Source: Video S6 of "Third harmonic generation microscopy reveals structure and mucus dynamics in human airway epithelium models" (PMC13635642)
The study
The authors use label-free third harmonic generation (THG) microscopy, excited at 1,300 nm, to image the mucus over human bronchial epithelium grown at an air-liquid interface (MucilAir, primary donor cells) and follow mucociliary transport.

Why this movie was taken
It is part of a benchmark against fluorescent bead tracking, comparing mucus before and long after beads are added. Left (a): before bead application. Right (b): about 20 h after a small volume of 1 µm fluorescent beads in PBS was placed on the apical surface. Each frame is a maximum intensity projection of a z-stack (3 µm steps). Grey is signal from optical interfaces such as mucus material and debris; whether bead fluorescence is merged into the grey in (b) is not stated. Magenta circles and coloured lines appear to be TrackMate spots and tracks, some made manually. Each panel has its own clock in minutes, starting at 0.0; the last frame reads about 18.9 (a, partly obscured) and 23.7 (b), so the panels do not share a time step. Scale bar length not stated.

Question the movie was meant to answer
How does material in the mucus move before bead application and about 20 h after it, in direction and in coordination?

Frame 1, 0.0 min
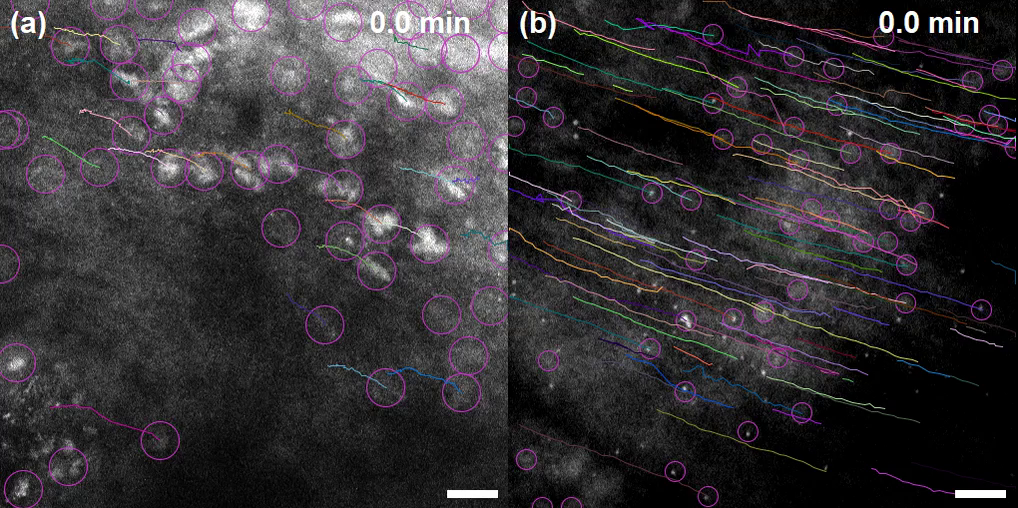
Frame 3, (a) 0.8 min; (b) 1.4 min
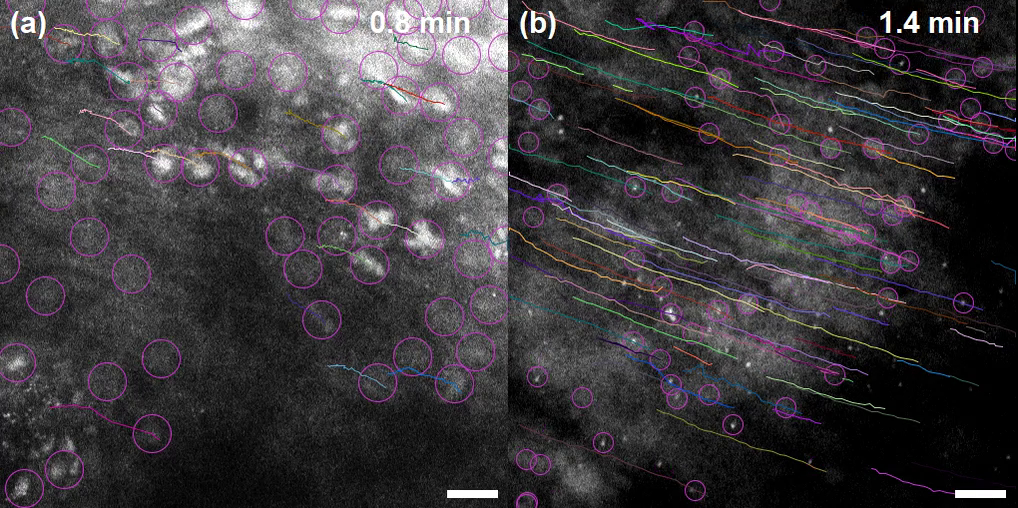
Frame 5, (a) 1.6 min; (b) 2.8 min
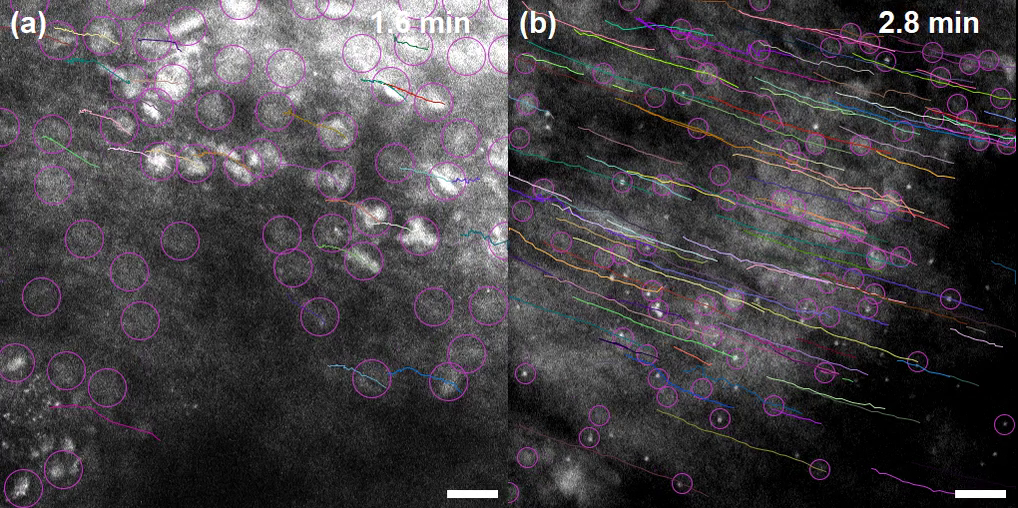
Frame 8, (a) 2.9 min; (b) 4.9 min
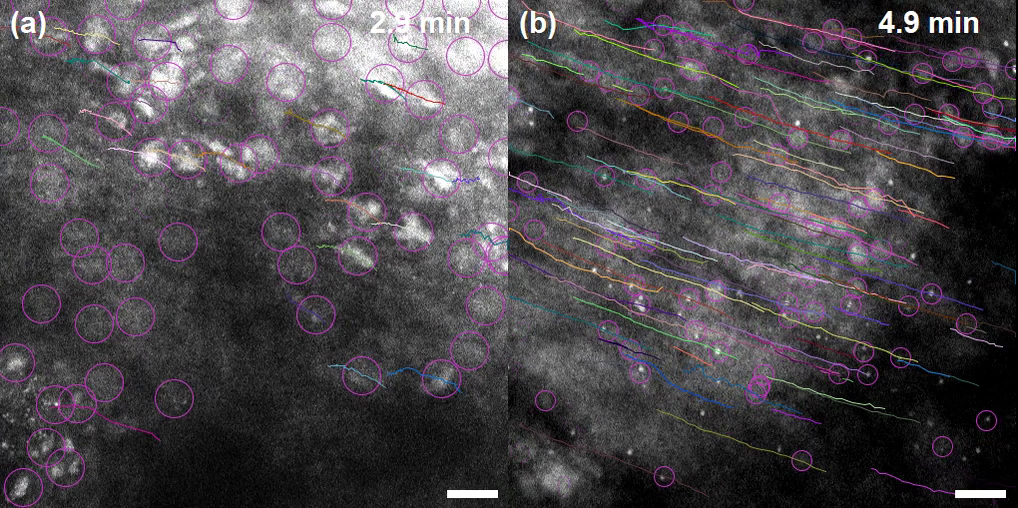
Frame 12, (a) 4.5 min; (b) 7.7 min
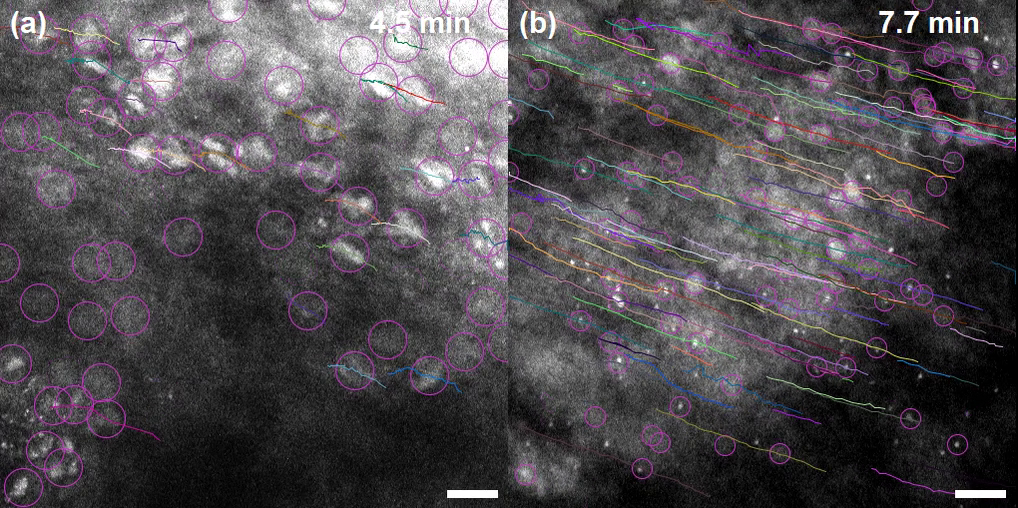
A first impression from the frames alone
Part of the haze border stays nearly pinned while the material crosses it. Seen: puncta and clumps stream across this border and travel a large fraction of the field. The border between haze and signal-poor zone on its middle and upper flank seems to retreat much less than the puncta travel, while the lower flank does seem to move with them. Clumps arriving from upstream become bright after entering the haze. Inference: part of the haze may mark a place on the culture and not a piece of mucus. There the moving gel may thicken, rise into the imaged depth, gain optical interfaces or receive new mucin from secretory cells below. This could also explain why travelling patches brighten without the sheet deforming. Fixed uneven illumination is possible, but panel (a) is brightest toward a corresponding upstream flank, so one shared shading pattern is unlikely. The border positions were judged by eye.

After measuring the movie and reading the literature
Moving mucus brightens at a nearly fixed border
In one movie, mucus and beads drift steadily across the view while the edge of the bright haze stays almost still; the likeliest but untested cause is that a sloping mucus layer is imaged through a fixed range of depths.

The decisive test of cause, the height of the mucus layer on both sides of the border, could not be run because only projections of S6 were available. What follows separates the motion, which was measured, from its explanation, which is inferred.

Seen, in one panel of one movie: about 20 h after bead application the mucus moves as a coherent sheet at about 5.5 px/frame. Puncta move equally fast in the dark zone (6 tracks) and in the haze (78 tracks). The haze border does not keep up. At half the haze plateau, 17 of 17 positions retreat more slowly than the material after brightness levels off (median -0.67 px/frame, range -3.35 to +1.78), while an image artificially carried with the flow returns -5.5 at all 17. Individual positions are noisy: at a lower threshold one lower-flank position reads -5.29, material speed, beside one reading +4.10. At half-plateau the lower flank is as slow as the rest, contrary to the first reader.

Material brightens as it crosses: 210 of 210 parcels rise, mean 0.22 to 0.74 of plateau. The parcels overlap and are not independent, but haze at a given place stays nearly steady meanwhile. The faint haze texture moves with the material in 5 of 5 regions, so it is not stationary epithelium. There is also a separate global brightening early in the movie.

Inferred: an imaging effect is likeliest, about 0.60. THG is very intense at the air-mucus surface; Fig. S8 shows a bright surface over a nearly dark bulk; the interface can leave the axial range (Fig. S5 legend). In Video S7 the surface slopes, and a virtual depth slab through it creates a haze/dark border. Haze near 26 beads rises 2.4-fold early while bead contrast is unchanged, as height drift but not gain would give.

Against this: the S7 virtual border was not pinned but drifted by about a fifth of the field, and material speed there could not be measured. S2 shows a nearly flat surface, and the paper calls the interface rather flat in Fig. 1. Bead and haze signals add almost linearly, which the slab model does not cleanly predict. Local thickening or new mucin (0.20) and fixed optical loss (0.13, tested on four beads only) remain open.

None of the 5 other movies clearly repeats the border, and the paper does not mention it. The nearest precedent, PMC13672628, describes mucus moving through droplets and channels of different heights. The caution that remains is modest: in this projection, haze extent should not be read as mucus extent.

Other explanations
1. Place-fixed change in the mucus itself (thickening, hydration, new mucin). About 0.20. For: haze texture belongs to moving mucus and brightens at a place; near-linear addition of bead and haze signal. Against: nothing shows secretion; border position follows overall brightness at 6 of 7 positions. A local thickness ridge overlaps with the slab explanation. Test needed: z-stacks and secretory-cell/mucin staining; not available.
2. Place-fixed optical loss (insert membrane, immersion liquid, thick epithelium; imaged from below). About 0.13. Against: in steady frames haze rises 2.9-fold across the border while bead contrast rises 1.29-fold, but only 4 beads could be used and bead contrast did rise. Time-mean patterns of panels (a) and (b) correlate at 0.09, against shared shading, if the sample was repositioned or not is unknown.
3. Stationary epithelium or cilia showing through. About 0.05. Against: with clumps masked, faint texture in 5 of 5 regions moves at material velocity (correlation 0.44-0.73; zero shift 0.00-0.13).
4. Threshold or global-brightening artefact only. About 0.02. Against: relative threshold and advected control. For: single positions at 30% and 70% scatter widely.

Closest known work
Nearest: PMC13672628 (opened by passage), reflection microscopy of ALI cultures: rotating mucus droplets joined by channels of different heights, described as a conveyor belt. Same: mucus moves through height structures. Differs: authors expect the structures to move over time; no THG haze or bead-crossed border.
PMC4975472 (opened by passage): simulated swirling mucus keeps a steady domed air-mucus surface. Same: stationary surface shape in moving mucus. Differs: theory, culture-wide.
PMC13635642 (source, opened): supplies the bright interface and limited axial range, not the border.
PMC5799192 (opened by passage): mucus swirls; nothing on a height border found.
PMC5596833, PMC10661087 (abstracts only): anchored mucus bundles; there the mucus is held back, here it crosses.
Left as new: only the description of a bead-crossed, nearly still THG haze border in one movie, probably an imaging effect.

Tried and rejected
Static epithelial texture: rejected in 5 of 5 regions. Simple global gain rise: disfavoured by 26 beads (bead detection required a contrast threshold, which may bias this). Shared illumination shading with panel (a): not supported, r = 0.09. Lower flank moving with beads: not supported at the 50% threshold. Decomposition as evidence of pinning: set aside as non-specific. Uniform-velocity decomposition of S5b and S3b: uninformative. S7 material speed: not measurable (correlations 0.05-0.26). Fixed-intensity borders: set aside because they follow overall brightness. Not run: layer height in S6 (no z-stack).

